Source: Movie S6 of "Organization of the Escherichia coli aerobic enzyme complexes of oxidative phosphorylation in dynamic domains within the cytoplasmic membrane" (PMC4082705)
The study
The authors fuse fluorescent proteins to individual OXPHOS complexes in E. coli BW25113. The fusions are in the chromosome, to avoid overproduction. They then examine where the complexes are in the cytoplasmic membrane of living cells and whether they move.

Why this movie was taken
It belongs to the FRAP set. A live cell, grown in minimal medium at 30°C, is streamed by TIRF microscopy, and part of it is bleached with a short laser pulse (405 nm). Going by file number, the strain is probably mcherry-sdhC (mCherry on complex II, succinate:ubiquinone oxidoreductase); egfp-nuoF (eGFP on complex I, NADH:ubiquinone oxidoreductase) is possible, as nothing in the frames labels it. The single grey channel shows the fluorescent protein; brighter means more signal from the tagged complex. One panel, 31 frames, no clock or scale bar; frame interval, bleached position and pixel size are not given.

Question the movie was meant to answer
What happens to the fluorescence in the bleached and unbleached parts of the cell after the laser pulse, and over what time?

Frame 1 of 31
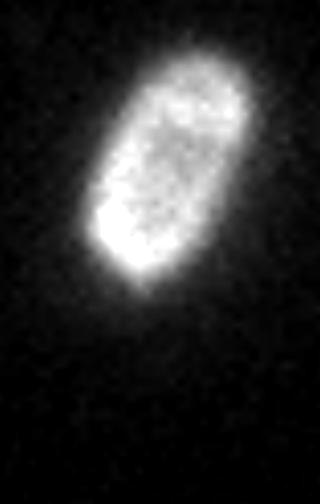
This is a single live E. coli cell whose respiratory chain sits in its cytoplasmic membrane. The tagged complex is probably complex II, which oxidises succinate to fumarate and passes the electrons to ubiquinone; if it is complex I instead, the donor is NADH and the complex also pumps protons. Either way, ubiquinol carries electrons through the lipid to the terminal oxidases, so complexes need not touch to work together. Whether they roam the whole membrane or stay in confined patches is what the bleach will test: mobile complexes would refill a bleached region at the expense of the unbleached one, whereas confined ones would leave it dark.

The cell appears not yet bleached, since tagged complex is present along its whole length with no dark sector. Its distribution is uneven. Signal is strongest at one pole and along the adjoining flank, forms a patchy band near the other pole, and is weaker but granular over the middle. The bright rim fits a membrane protein, because side membrane seen edge-on stacks more complexes along the line of sight. The polar excess may be real clustering, though cell tilt in the TIRF field could contribute, and display saturation there hides its true size.

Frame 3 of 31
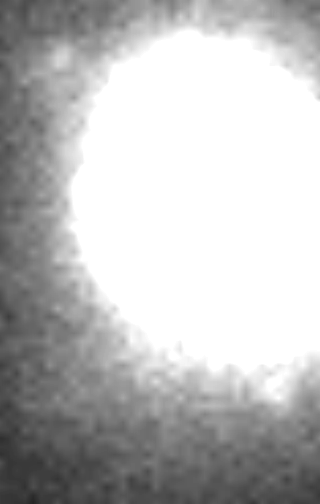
The cell is now probably taking the 405 nm pulse. Glare far wider than the cell saturates the view and lifts the background, which no change in complex number could do within two frames, so it reports laser light rather than biology. The frame just before it is completely black, which means the camera or excitation was off, not that the complexes went dark. The glare covers the whole cell but is centred beyond the cell's midline, toward the flank opposite the one that was brightest, so complexes on that side probably receive the highest dose. Its saturated edge overstates the bleached area, and where the tag was lost cannot yet be read.

In the membrane, the light should be destroying fluorescent-protein chromophores while leaving most tagged complexes in place, dark but probably still able to pass electrons to ubiquinone. That separates visible from invisible complexes without removing any. Any that diffuse through the beam during the pulse would also go dark, blurring the boundary. The first frames after it should show whether that boundary is sharp and whether it holds.

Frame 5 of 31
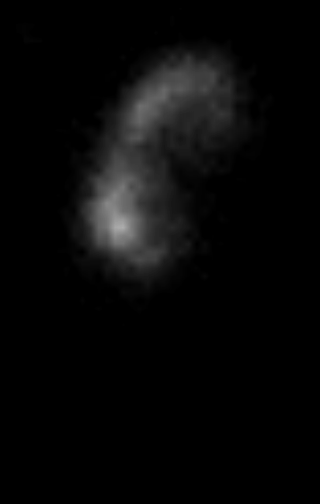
The pulse is over, and the cell now carries a small, lopsided population of visible complexes. Only about a quarter of the cell's displayed signal remains. Much of the tag on the flank facing the beam has been destroyed. The tagged complexes still seen form a crescent along the opposite flank, ending in a bright patch at one pole and a fainter arc round the other. The mid-cell membrane nearest the beam is darkest, with weak signal left toward both poles.

The flank away from the beam also keeps only about a third of its signal, so stray light probably bleached much of its tag too. Complexes exchanging with the beam during the pulse could also lower it. A second black frame separates the pulse from this view, so some mixing may already have happened unseen. The graded edge likewise fits either a soft beam profile or some movement.

The missing signal most likely means dark tags, not lost complexes. The steep difference across the cell shows that mixing has not evened it out yet. With no time scale, that does not prove immobility; the test is whether the dark flank brightens as the crescent dims.

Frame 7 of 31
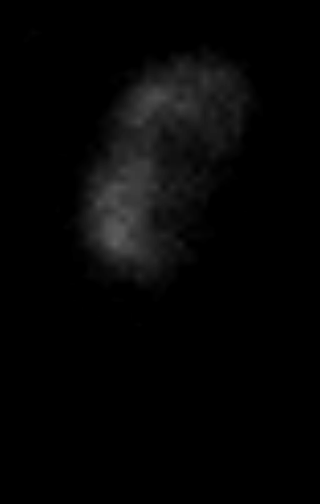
The visible complexes are becoming fewer overall, yet the darkest membrane is gaining signal. The crescent fades in each successive frame, and the polar patch loses nearly half its brightness without a matching gain elsewhere. Redistribution alone would conserve the visible tag, so the excitation light is probably still bleaching it, by about a fifth per frame; loss of complexes from the membrane is unlikely this quickly.

A smaller change points to exchange. The darkest mid-cell membrane facing the beam brightens about 1.7-fold over these two frames, while the flank opposite it falls by about a third. Photobleaching, even or uneven, cannot make a region brighter. Tagged complexes diffusing in from unbleached membrane would do this. Recovery of some chromophores from a reversible dark state could as well, because fluorescent proteins can switch back within seconds and mimic recovery [PMC4169462]; a slight shift of the cell is a weaker alternative.

Mixing remains incomplete: the crescent still outshines the beam-facing flank, with brighter patches persisting near the pole and on the opposite shoulder. Without a frame interval, this cannot yet be called slow or fast, or taken as confinement.

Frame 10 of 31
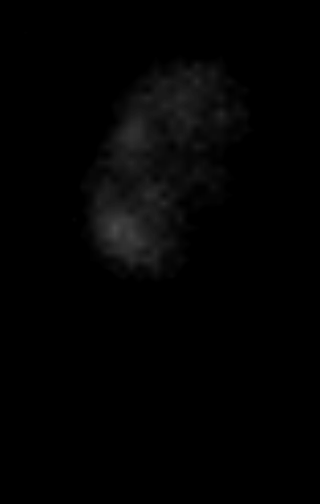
The tagged complexes first spread further across the membrane and then become patchier, while the visible total keeps falling. The evenest moment is the frame before this one: the crescent has lost its edge, and mid-cell membrane out to the long axis matches the opposite flank. Across the middle of the cell, the beam-facing flank had under a fifth of the opposite flank's signal just after the pulse; here it reaches about two-fifths, compared with nine-tenths before bleaching. Even photobleaching would preserve that ratio. Visible complexes diffusing across while dark ones move the other way fit best, because the darkest membrane held its raised signal while everything else dimmed. Uneven excitation alone would not do that, though return from a reversible dark state could add to it.

In the present frame the beam-facing flank drops back to just over a quarter of its opposite, so the approach to evenness is partial and fluctuates.

One pole still holds the most signal, and over the last frame its patch does not dim although the total falls by a fifth. Complexes may be retained or arriving there, or this may reflect the pre-bleach excess or cell tilt. The shoulder patch near the other pole has faded, and small spots along the flank change between frames; the smallest could be photon noise.

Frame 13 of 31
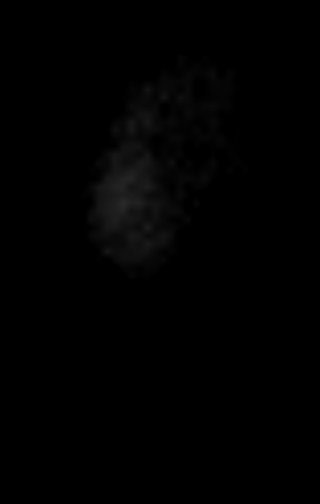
The visible complexes keep losing tag to the imaging light, and those that remain are concentrated in one half of the cell. The polar patch stayed compact and kept most of its brightness for two more frames, while the cell total fell by over a third. In the last frame it gave way, losing about three-fifths of its signal to a weaker, broader glow reaching from that pole along the same flank toward mid-cell. Membrane next to the patch kept or slightly gained signal while the patch dimmed, so complexes may be spreading out of it as a loose, mobile group. Bleaching alone would dim the patch in place, but a focus or tilt change could mimic the spread.

The beam-facing flank looks darker again, and the far pole has almost vanished. This need not mean that mixing has reversed. The display now cuts off the faintest membrane: almost a quarter of the cell lies exactly at black, and the background shows no noise at all. A hidden residue of only about one per cent of the display range would leave the ratio between bleached and unbleached membrane close to where it stood three frames ago. The dark flank is therefore no longer good evidence for or against exchange, whereas the shift along the brighter flank can still be read.

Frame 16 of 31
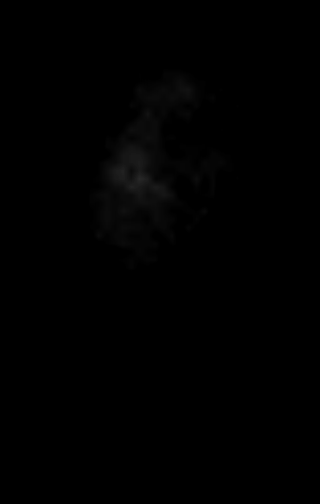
The remaining visible complexes appear to be shifting within the membrane as a group, rather than simply fading where they were. The broad glow near the pole condensed in the next frame into a compact patch farther along the same flank, toward mid-cell. The membrane there became brighter in absolute terms while the cell total fell by a third, which bleaching cannot do. The patch then broke into smaller spots and now forms an irregular cluster with an arm reaching partway across the cell. The pole it left has dimmed while the cell's outline there stays put, so drift of the whole cell is a poor explanation. Patches of complexes moving through the lipid would fit. Tilt or focus probably contributes, because in the last step the total did not fall at all despite continued excitation.

The re-condensing means the spread at frame 13 was not lasting dispersal. Free single complexes would be expected to even out, so they are probably held in mobile clusters; in other work, E. coli cytochrome bd sits in mobile domains about 100 nm across, and other respiratory complexes in separate, similar ones [PMC4276291].

The beam-facing flank was at the display's black level for two frames, so its true content is hidden. A faint patch now shows there, and faint signal returns at the far pole, both close to the noise.

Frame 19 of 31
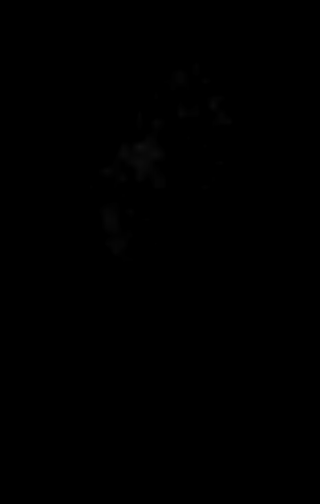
The pool of visible complexes is nearly exhausted, because the imaging light has probably bleached most of the tag that survived the pulse. The complexes are probably still in the membrane, but dark. Those still seen stay mainly in a patch on the flank opposite the beam, near mid-cell. This patch stretched along the flank and lost its arm, held its brightness for a frame, then shrank to a small cluster with a fainter remnant toward one pole.

On the beam-facing flank, the faint patch seen at frame 16 strengthened at frame 17, when that flank reached about two-fifths of the opposite one across mid-cell. It broke into specks in the next frame and had gone by the last. Complexes may have crossed, which would fit exchange between the flanks, but a focus change could also have lifted this membrane above the display's black level. With about four-fifths of the cell now at black, renewed darkness there does not argue against exchange.

The retained patch fits complexes held in clusters or confined zones. Its small shifts in these frames are no larger than the flicker, so they add nothing to the clearer relocation along the flank that ended at frame 14.

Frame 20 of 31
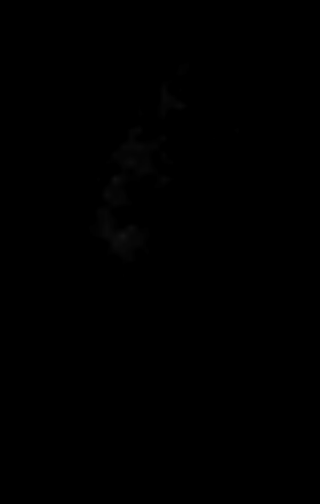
The few complexes still visible continue to lie on the flank opposite the beam, now as a broken chain running from the mid-cell patch to the pole where the faint remnant lay. That pole is about three times brighter than one frame ago, while the mid-cell patch stays in place but is more diffuse. The cell's visible total rises by about a third in this step, which spreading along the flank cannot do by itself. Chromophore blinking, a slight focus change or photon noise would, so the brightening does not establish movement.

The brighter pole means the previous frame understated the remaining visible pool, so the tag there was not simply bleached away.

The beam-facing flank shows nothing: its few specks near the far pole have gone. The chain follows part of the crescent left by the pulse, so the brightest surviving tag still marks the side that was spared. That does not show how well the complexes have mixed, because about four-fifths of the cell lies at the display's black level, and a nearly even spread would leave the same picture once only its brightest parts rise above it.

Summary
Complex II (probably the tagged complex here) sits in the cytoplasmic membrane and passes electrons from succinate to ubiquinone. Because ubiquinol diffuses through the lipid, the respiratory complexes need not touch one another. At frame 1 tagged complexes lined the whole cell, unevenly, with most at one pole and the adjoining flank. At frame 3, between two black frames, the laser pulse probably destroyed chromophores, leaving dark complexes in place. At frame 5 about a quarter of the signal remained, as a crescent on the flank away from the beam. Over frames 5–9 the total fell by about a fifth per frame, yet the darkest membrane brightened and the flanks became more alike. The polar patch kept its brightness from frame 9 to 12 while the total halved, then gave way at frame 13; by frame 14 a patch had brightened farther along the same flank. By frame 20 only a broken chain remained there. The last traces went by about frame 25, and the movie ends black. It gives no times in seconds.

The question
The movie answers it partly: the bleached membrane recovers, but not fully. The mid-cell membrane nearest the beam rose about 1.75-fold by frame 8 while the opposite flank fell by more than a third. The ratio between the two flanks across mid-cell went from 0.18 at frame 5 to 0.42 at frame 9, against 0.91 before the pulse, roughly a third of the way back. Bleaching cannot make membrane brighter, so exchange of visible and dark complexes is likely, although return from a reversible dark state could add to it [PMC4169462]. The unbleached side faded throughout, mostly from imaging light. After about frame 10 the beam-facing flank looks dark again, but the display's black level then hides the faintest membrane, so the final extent of recovery cannot be read. In another bleached cell from the same set, probably with cytochrome bo3 tagged, the bleached half also regained signal relative to the other half, over tens of frames. Without frame intervals, neither gives a recovery time or a comparison of speed.

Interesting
First, one pole held excess complex at frame 1 and stayed brightest through frame 12, holding its brightness while the cell faded. Polar retention, perhaps by cardiolipin-rich membrane, is possible; I am moderately sure of the excess but unsure of its cause, because cell tilt could contribute. Polar clustering is not general for respiratory complexes: E. coli nitrate reductase gathers at the poles during anaerobic respiration but is spread evenly with oxygen [PMC4466248]. Imaging many cells in three dimensions, and a cardiolipin-deficient strain, would test it.

Second, between frames 12 and 14 the brightest patch moved from the pole to near mid-cell, and membrane at the new site brightened in absolute terms. Complexes may travel as clusters, like the mobile cytochrome bd domains described elsewhere [PMC4276291], or a focus change may have revealed a second patch. In an unbleached cell of the same set, probably the same strain, patches also rearranged between frames, so the pulse is not needed for this. My confidence is moderate that the distribution changed and low that one cluster travelled. Tracking sparsely labelled complexes, with fixed cells as a control for focus, noise and blinking, would tell these apart.

Third, asymmetry seemed to return after the flanks had become more alike. Simple diffusion should not undo mixing. A hidden residue of only one or two per cent of the display range would hold the ratio near its earlier value through frame 15, so this is more likely a display cut-off than complexes rejoining preferred zones. My confidence is moderate. Raw camera counts, weaker imaging light and a fully bleached cell as a dark-state control would settle both this and how much of the early recovery is movement.

